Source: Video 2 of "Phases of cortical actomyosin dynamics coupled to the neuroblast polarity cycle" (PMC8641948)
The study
The authors film whole neuroblasts (asymmetrically dividing neural stem cells) in brain explants from third-instar Drosophila larvae, to learn how the actin cytoskeleton behaves at the cell cortex through the division cycle and how this relates to the polarity protein aPKC, a Par protein.

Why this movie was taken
It records aPKC and F-actin simultaneously in the same neuroblast, with no drug treatment. Left panel: GFP-aPKC, expressed from its endogenous promoter (grey). Middle: the F-actin sensor mRuby-LifeAct, driven by insc-GAL4 in neuroblasts and their progeny (grey). Right: merge, aPKC green and LifeAct magenta. All panels are maximum intensity projections of the front hemisphere of the cell, from spinning disk sections 0.5 µm apart. The printed clock (mm:ss, apparently relative to nuclear envelope breakdown, as in the paper's related movies) runs from -31:50 to 15:40, with about 10 s between distinct images. Neighbouring cells are also visible; no label in the two frames seen marks the neuroblast or its poles. No scale bar is seen.

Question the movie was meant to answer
How do aPKC and actin each behave at the cortex over time, and are their behaviours related?

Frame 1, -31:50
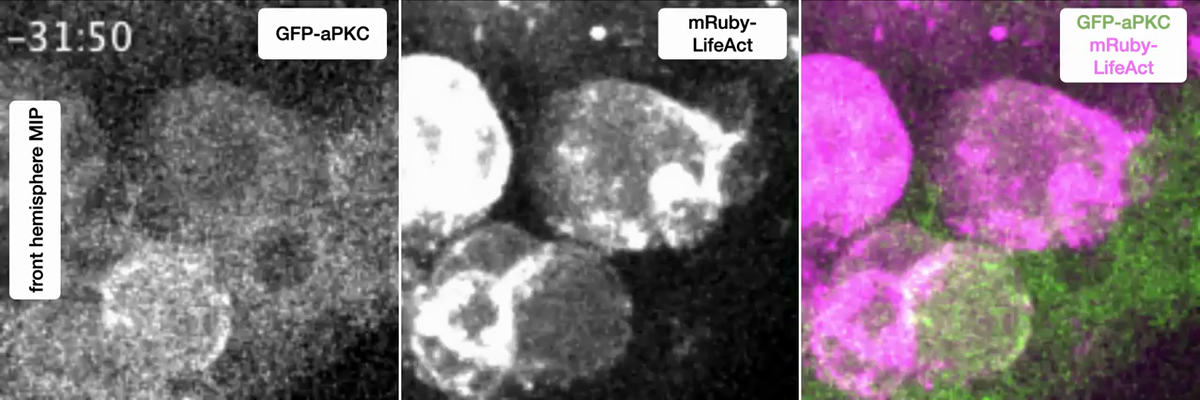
Larval brain neuroblasts divide asymmetrically, and the system here is the cortex that makes this possible. In earlier work, aPKC, a Par-complex kinase, is cytoplasmic in interphase, gathers on the apical membrane as mitosis begins, and drives fate determinants off it so that they collect basally. Division then yields a large self-renewing neuroblast and a small ganglion mother cell. Drug studies show that aPKC polarity needs intact F-actin, but not what the actin itself does meanwhile; imaging both together in an undrugged cell addresses that.

The large central cell is probably the neuroblast to follow, and at nearly 32 minutes before nuclear envelope breakdown it looks unpolarized for aPKC, as expected for interphase. Its GFP-aPKC is faint and diffuse, with no cap or bright rim. Its F-actin is already uneven: LifeAct marks scattered patches across the facing surface and is densest on one side, near a small, bright, rounded structure and other small cells, perhaps recent progeny. Actin asymmetry thus precedes visible aPKC asymmetry, though this could reflect cell contacts rather than polarity. By contrast, the cell below it carries aPKC along its edge, so it may be at another cycle stage. One frame cannot show whether the patches move.

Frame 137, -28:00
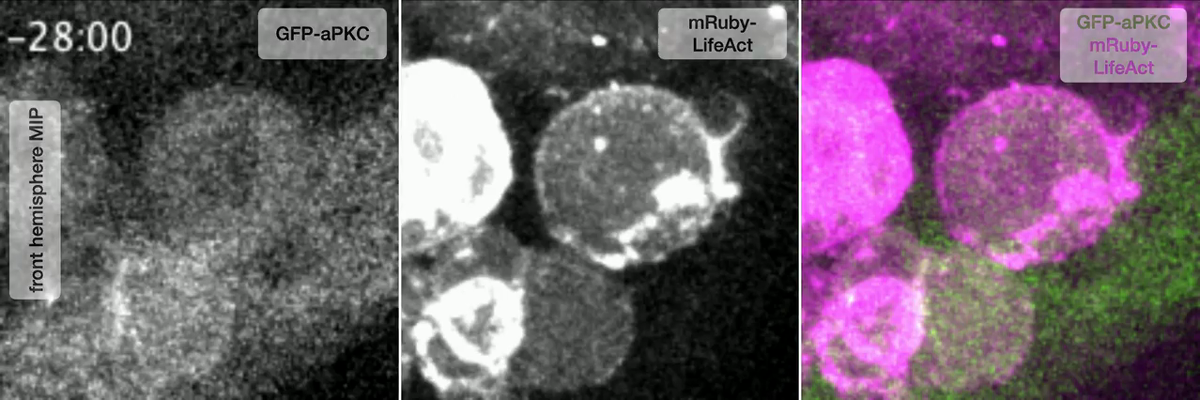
The neuroblast's cortical actin assembles and clears in repeated pulses while aPKC stays unpolarized, so interphase actin activity does not depend on an aPKC cap. LifeAct patches spread over the facing surface, largely clear within about 40 seconds, then return along the upper flank near -30:30 and over the far half of the surface and upper flank near -29:00, giving successive pulses about 80 to 90 seconds apart. By -28:00 the surface is mostly clear and a thin actin rim outlines a rounder cell. Regular pulses of this kind probably reflect an excitable cortex, in which local actin assembly triggers its own disassembly, perhaps with myosin contraction; successive pulses light different regions, and no steady drift in one direction carries the actin across the cell.

The actin that persists is the rounded structure and the border with the small neighbours, which strengthens the cell-contact explanation and weakens my earlier suggestion of an early polarity. In the cell below, aPKC fades from the outer edge and remains mainly as a line against its actin-rich neighbour, possibly as it leaves mitosis, though a focus shift could contribute.

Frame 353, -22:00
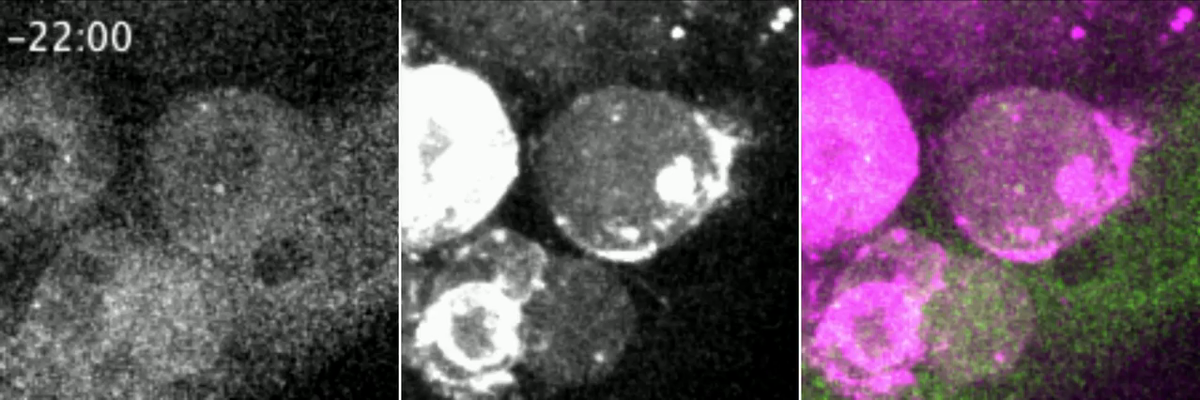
The neuroblast keeps sending short-lived pulses of actin assembly across its cortex, about one every 80 seconds, and no aPKC patch forms behind them. Each pulse appears to travel: LifeAct fills the far flank, away from the small cells, at -27:00, the upper edge by -26:30 and the flank beside the small neighbours by -26:10, and a similar sequence runs from about -25:40 to -24:40. Further far-flank pulses follow near -24:20 and -23:00, and by -22:00 that side is clear again. A given stretch of cortex stays bright for only 20 to 40 seconds, so a wave of local assembly and disassembly fits better than actin being dragged along. The cell bulges toward its small neighbours around -26:00, as a pulse reaches that flank, so the pulses may carry contractile force, though pulling by those neighbours is also possible.

GFP-aPKC stays diffuse, with a dimmer centre that fits exclusion from an intact interphase nucleus. Pulsing actin is therefore not enough to recruit aPKC; a cell-cycle signal is probably still missing.

In the cell below, the aPKC line fades steadily and is essentially gone by about -22:30 while the adjoining actin remains bright. This favours aPKC leaving the membrane over a simple focus shift.

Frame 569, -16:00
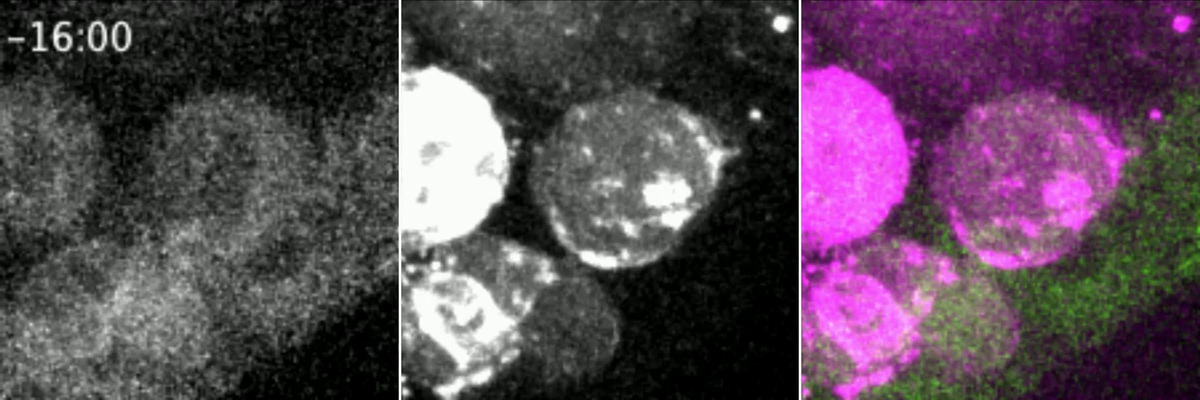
The neuroblast still has an unpolarized, interphase-like aPKC distribution, and its actin pulses continue but are weaker than before. Brief LifeAct pulses cross the upper surface near -21:40, the lower surface near -20:20 and much of the upper half near -18:50, each lasting about half a minute; between them the facing surface is fairly clear and LifeAct is strongest along the rim. Around -18:00 to -16:30 the activity is mostly brightening and dimming of the upper rim, and at -16:00 short patches again cross the surface. The pulse generator therefore seems to be turned down here rather than switched off, perhaps because less of the cortex is excitable at a time.

The border with the small neighbours also remodels. Its ragged, actin-rich projections at -21:00 to -20:00 give way to a smoother, tapered edge, and by -16:00 the cell is rounder, with only a small spike left. Changing adhesion or cortical tension could explain this; it need not be mitotic rounding yet.

GFP-aPKC forms no cap, and its dimmer centre persists, fitting an intact nucleus. The pulses do not visibly concentrate it. The cell below, which lost its aPKC line, has not regained it.

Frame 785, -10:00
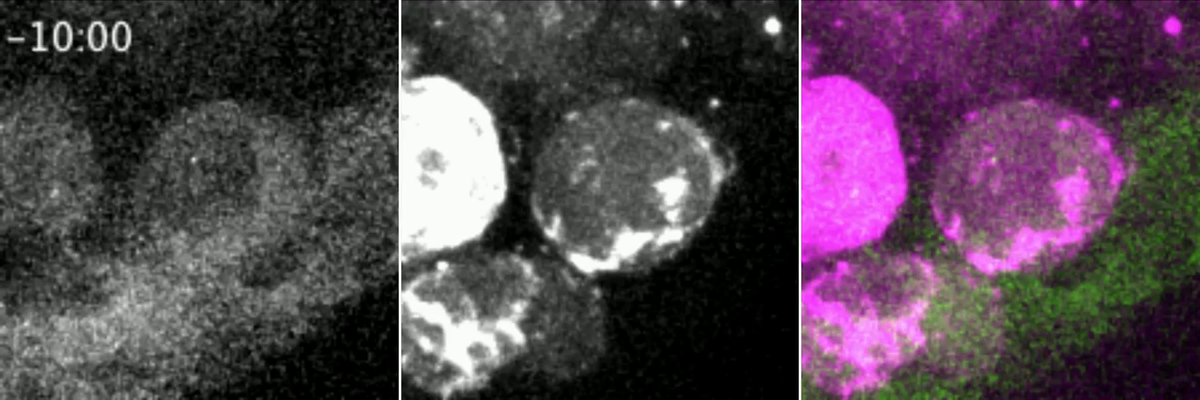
The neuroblast holds a lasting store of cortical actin along the edge facing the cell below, while strengthening pulses sweep from that lower half to the opposite edge; aPKC remains unpolarized. LifeAct arcs light the upper rim again and again, near -14:50, -13:50, -12:50 and -11:40, and from about -14:00 the pulses come every 70 seconds or so. In one clear case actin brightens over the lower surface at -12:10, over most of the facing surface by -11:50 and at the upper rim by -11:40 to -11:30; across the later pulses in this stretch the upper rim follows the lower surface by about 20 seconds. Each region clears again within half a minute, so these look like waves of assembly rather than net transport. Bright patches and short bands near the lower edge outlast the pulses, and by -10:00 they form a thick, ragged band. Assembly is probably favoured there; adhesion could also anchor the filaments. The bright structure beside the small neighbours shrinks sharply by about -14:00.

GFP-aPKC forms no cap or crescent over this band, and its dimmer centre fits an intact nucleus. A tiny aPKC focus stays near the edge of the dim centre from about -14:30 to -12:30, too long for noise, and could be a vesicle, centrosome or membrane cluster. Neither sustained nor pulsing actin has visibly recruited aPKC.

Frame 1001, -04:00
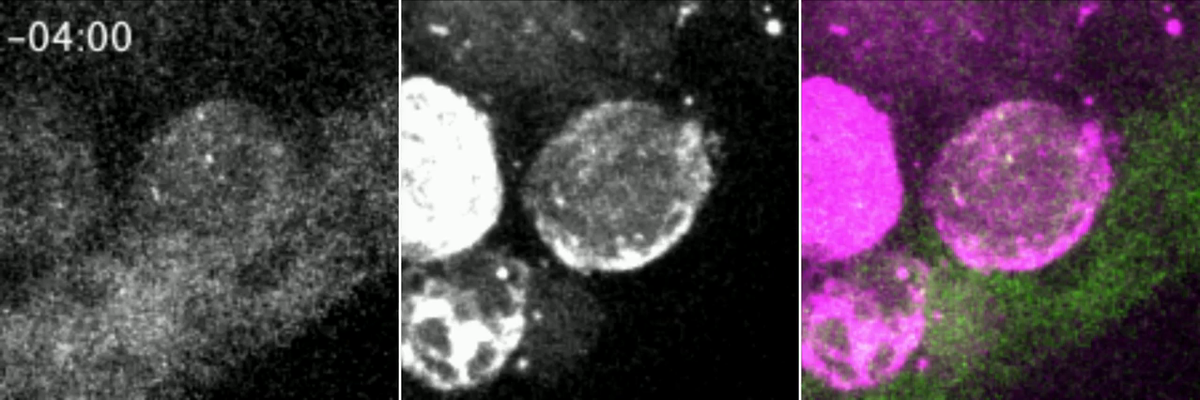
The neuroblast drives its strongest and most regular actin pulses yet, about one every 65 to 70 seconds, while the first lasting aPKC foci appear. Fine LifeAct texture floods the lower and central surface at -08:30, again at -07:20, -06:00 and -05:00, and after the first two of these an arc lights the upper rim some 20 to 30 seconds later; at -07:50, -06:30 and -04:30 the facing surface is nearly clear. The texture is therefore the crest of each passing pulse, not yet a stable network. Pulses now cover more of the cell at once and look finer than the coarse patches of earlier interphase, which may reflect rising mitotic kinase or Rho activity, though no marker here reports either. The actin-rich edge facing the cell below breaks into clumps by -08:50, and by -04:00 these have merged into a smoother band.

GFP-aPKC still forms no cap, but foci now persist on the upper half. One near the middle of the facing surface is present in nearly every image from -06:30, one at the upper edge recurs from about -05:50 and another sits toward the far flank. They keep roughly their places while pulses pass over them. In earlier work aPKC foci first appear in early prophase, mostly on the apical half, and stay near where they form (PMC6524966), which fits, though vesicles or a centrosome remain possible. The dimmer centre is also less distinct by -04:40.

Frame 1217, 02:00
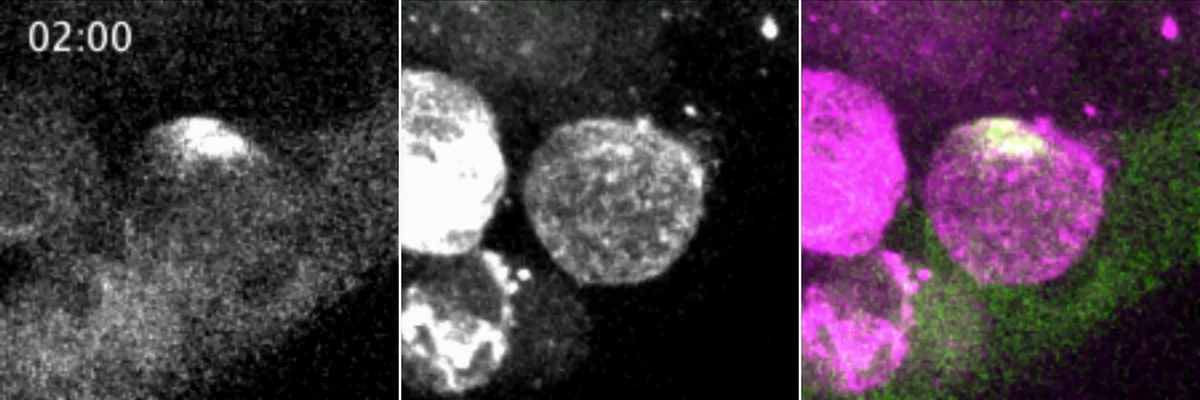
The neuroblast is now polarizing: its actin switches from pulses to a continuous flow toward the upper pole, and aPKC collects on the membrane there and condenses into a cap, which identifies that pole as apical. The last clear actin pulse passes near -03:50. From about -02:20 a fine LifeAct network stays on the surface and its features move steadily apically, at roughly 4% of the cell's diameter per minute, then nearly twice as fast by 01:40 to 02:00. Small GFP-aPKC patches lengthen at the upper edge from about -02:50, more appear below them by -02:20, and the field brightens until about -00:20. Its total signal then hardly changes while its area shrinks by roughly a quarter by 02:00. Recruitment therefore comes mostly first and gathering afterwards, and the aPKC field draws up alongside the moving actin. Earlier work found that such coalescence needs F-actin (PMC6524966); shared movement alone cannot show that actin pulls aPKC.

Actin also becomes denser under the growing cap, while the band on the lower, now basal, edge thins and is largely gone by 02:00. The flow could carry some of it apically, with disassembly removing the rest.

The aPKC foci seen before -04:00 lie where the patches later grow, so at least some were probably early apical clusters. The earlier actin-rich edge was opposite the future cap, so it did not mark where aPKC would gather.

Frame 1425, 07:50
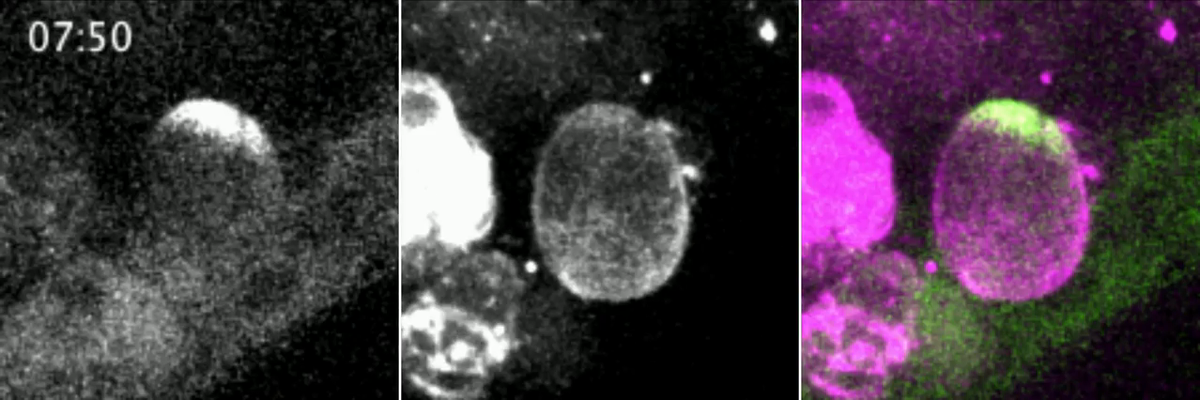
The neuroblast keeps its cortex flowing apically through what is probably metaphase, holding aPKC in a tight cap, and then stops and begins to reverse that flow as it elongates. Fine LifeAct features still move toward the apical pole from 02:00 until about 06:20, fastest before 03:00, and actin stays enriched where the cap sits. Over the first half of this flow, to about 04:20, the aPKC cap shrinks by more than a quarter while losing less of its signal, as expected if moving cortex compacts it; it then changes little until about 07:00.

From about 05:40 to 06:00 the cell lengthens along the apical-basal axis, and by 07:50 it is clearly oval with no furrow yet. This fits the onset of anaphase, when spindle elongation and altered cortical tension would lengthen it, though chromosomes are not marked. Apical actin movement stalls near 06:40, and by 07:40 features on the surface begin to drift basally. Apical actin thins and the upper flank clears as the basal half becomes denser. In earlier work, myosin clears from the apical cortex by a basally directed flow at anaphase onset (PMC5680339), which this resembles. The aPKC cap starts to broaden at about 07:00 to 07:20, as the apical flow ends, so loss of that flow may free it to spread; stretching of the membrane could add to this.

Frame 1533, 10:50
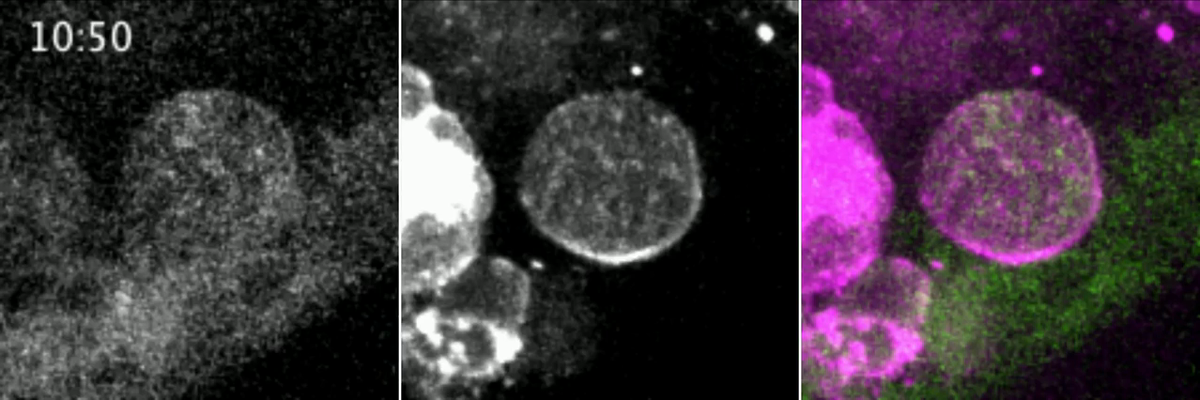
The neuroblast divides unequally while its actin cortex and its aPKC both stream basally. From 08:00 LifeAct features on the facing surface move away from the apical pole at about 6% of the cell's diameter per minute, and aPKC patches move the same way at a similar speed until after 10:30. Actin stays dense basally, and by 08:50 a band marks the boundary of a small basal lobe; by 09:20 the cell is pear-shaped, and by 09:50 the lobe has narrowed to a probable ganglion mother cell. A basally placed actomyosin ring would explain this. In other work, myosin leaves the apical cortex about a minute before the basal cortex, letting the apical side expand (PMC5680339); the widening upper half fits that. From 10:00 the lobe shrinks from view and by 10:40 to 10:50 is gone, probably lying deeper than the projected half, so completed abscission is not shown. The bright basal rim is probably the furrow or the daughter-cell contact.

The aPKC cap breaks visibly into patches between 08:20 and 08:40, covers its widest area near 09:40, and fades to near-diffuse by 10:50, with none visible in the lobe. Spreading comes first, with little loss of signal, and loss from the membrane follows from about 09:30. Actin persists as a rim and scattered spots, so cap loss goes with a reversed cortical flow rather than wholesale actin loss.

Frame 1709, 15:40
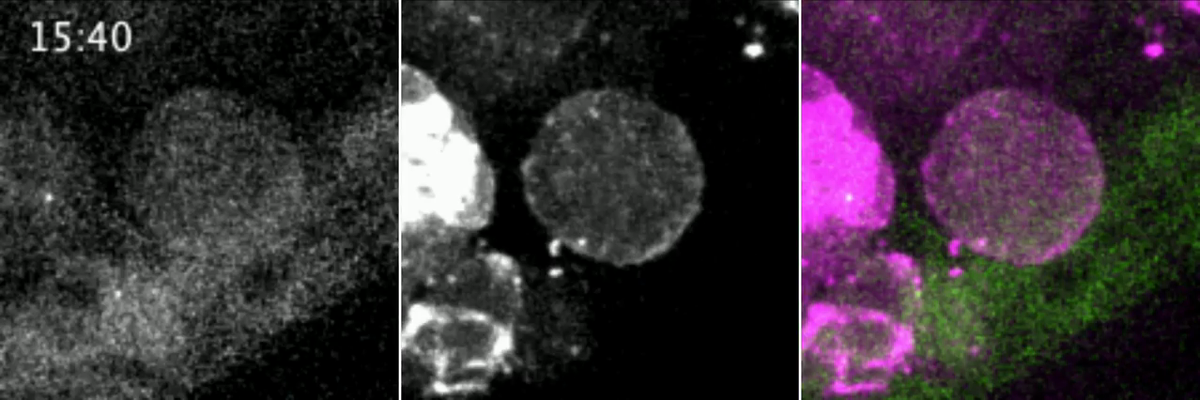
The neuroblast is resetting toward an unpolarized, interphase-like state, with aPKC loss finishing before the basal actin is dismantled. Faint aPKC patches and traces of apical rim remain at 10:50 to 11:30, a few spots linger, and by about 12:30 the signal is diffuse. This fits release into the cytoplasm as mitotic kinase activity falls, though dilution or degradation could contribute; in earlier work, too, cortical aPKC dissipates into the cytoplasm at the end of division (PMC6524966). No dimmer centre is yet clear, so nuclear re-formation cannot be read from aPKC here.

LifeAct spots on the facing surface keep creeping basally until about 14:00, more slowly and less steadily than during division, so cortical movement continues after the aPKC patches have gone; part of this may be the cell changing shape. LifeAct stays bright on the basal rim through about 13:10, fades by 14:00, and by 15:40 is a thin, uneven edge with small spots. The flattened base rounds up meanwhile, as expected if furrow or daughter-contact actin disassembles and tension evens out. The daughter stays out of view, so abscission remains unshown. The actin pulses of interphase have not resumed.

Across the movie, actin pulses without aPKC polarity in interphase, then flows apically as the cap forms and basally as it breaks up. This close timing suggests coupling; it does not prove cause.

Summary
The neuroblast's cortical actin passes through distinct regimes during the cycle, and aPKC is polarized in only part of it. From -31:50 to about -03:50, LifeAct pulses cross the surface, about every 80 seconds at first and every 65 to 70 seconds later. They light the cortex in sequence and leave it clear between pulses, while aPKC stays diffuse except for small foci that persist from about -06:30. From about -02:20 a fine actin network instead moves continuously toward the apical pole. aPKC patches grow there from -02:50, brighten until about -00:20, then are gathered into a cap that is tightest after 04:20, over enriched actin. The apical movement ends at about 06:40 as the cell elongates, and by 08:00 actin moves basally. The cap broadens from 07:00 to 07:20, breaks up by 08:40 and streams basally with the actin. The cell pinches unequally, with a small basal lobe, probably the ganglion mother cell, forming by 09:50 and leaving view by 10:50. aPKC is diffuse by about 12:30; basal actin fades afterwards.

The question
The movie answers most of it. Actin is dynamic at all stages, whereas aPKC is on the cortex in patches or a cap only from about -02:50 to 11:30. In interphase the two are not visibly related: dozens of passing pulses and a persistent actin-rich edge recruit no aPKC cap. In mitosis they move together: actin's switch to apical flow coincides with patch growth and precedes most of the compaction, and its reversal accompanies the cap's spread. The pattern of actin movement therefore matters more than actin presence. It does not show cause, because one undrugged cell was followed and cell-cycle kinases could drive both. In the study's cytochalasin D movie the apical movement of cortical actin is nearly absent and aPKC stays spread over a broad apical region, which supports a role for actin; earlier work with latrunculin also found that coalescence fails (PMC6524966).

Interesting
1. Small aPKC foci appear in the neuroblast well before the cap. One lasts from about -14:30 to -12:30, and several persist from -06:30 on the upper half, holding their places while actin pulses pass. The later ones lie where the patches grow, so they may be early membrane clusters; a centrosome or vesicles remain possible. Confidence is moderate for persistence, low for identity. Co-imaging Par-3/Bazooka, membrane and centrosome markers would distinguish these.

2. The long-lived actin edge before mitosis (-15:00 to -04:00) lies opposite the future cap, and in the last ten minutes or so before mitosis many pulses start on that side and reach the future apical edge about 20 seconds later. It might foreshadow the basal side, or reflect adhesion to the cell below. The position and timing are clear here, the meaning uncertain. Comparing many neuroblasts, including isolated cultured ones, would test whether it predicts the division axis.

3. The rounded actin structure beside the small neighbours shrinks mostly between about -18:00 and -14:00, and is gone by about -06:30. The neuroblast may loosen progeny contacts as it rounds, though cell movement or rotation out of the front hemisphere is possible. Confidence is moderate for the loss, low for the cause. Full-volume imaging with E-cadherin and membrane markers would test it.

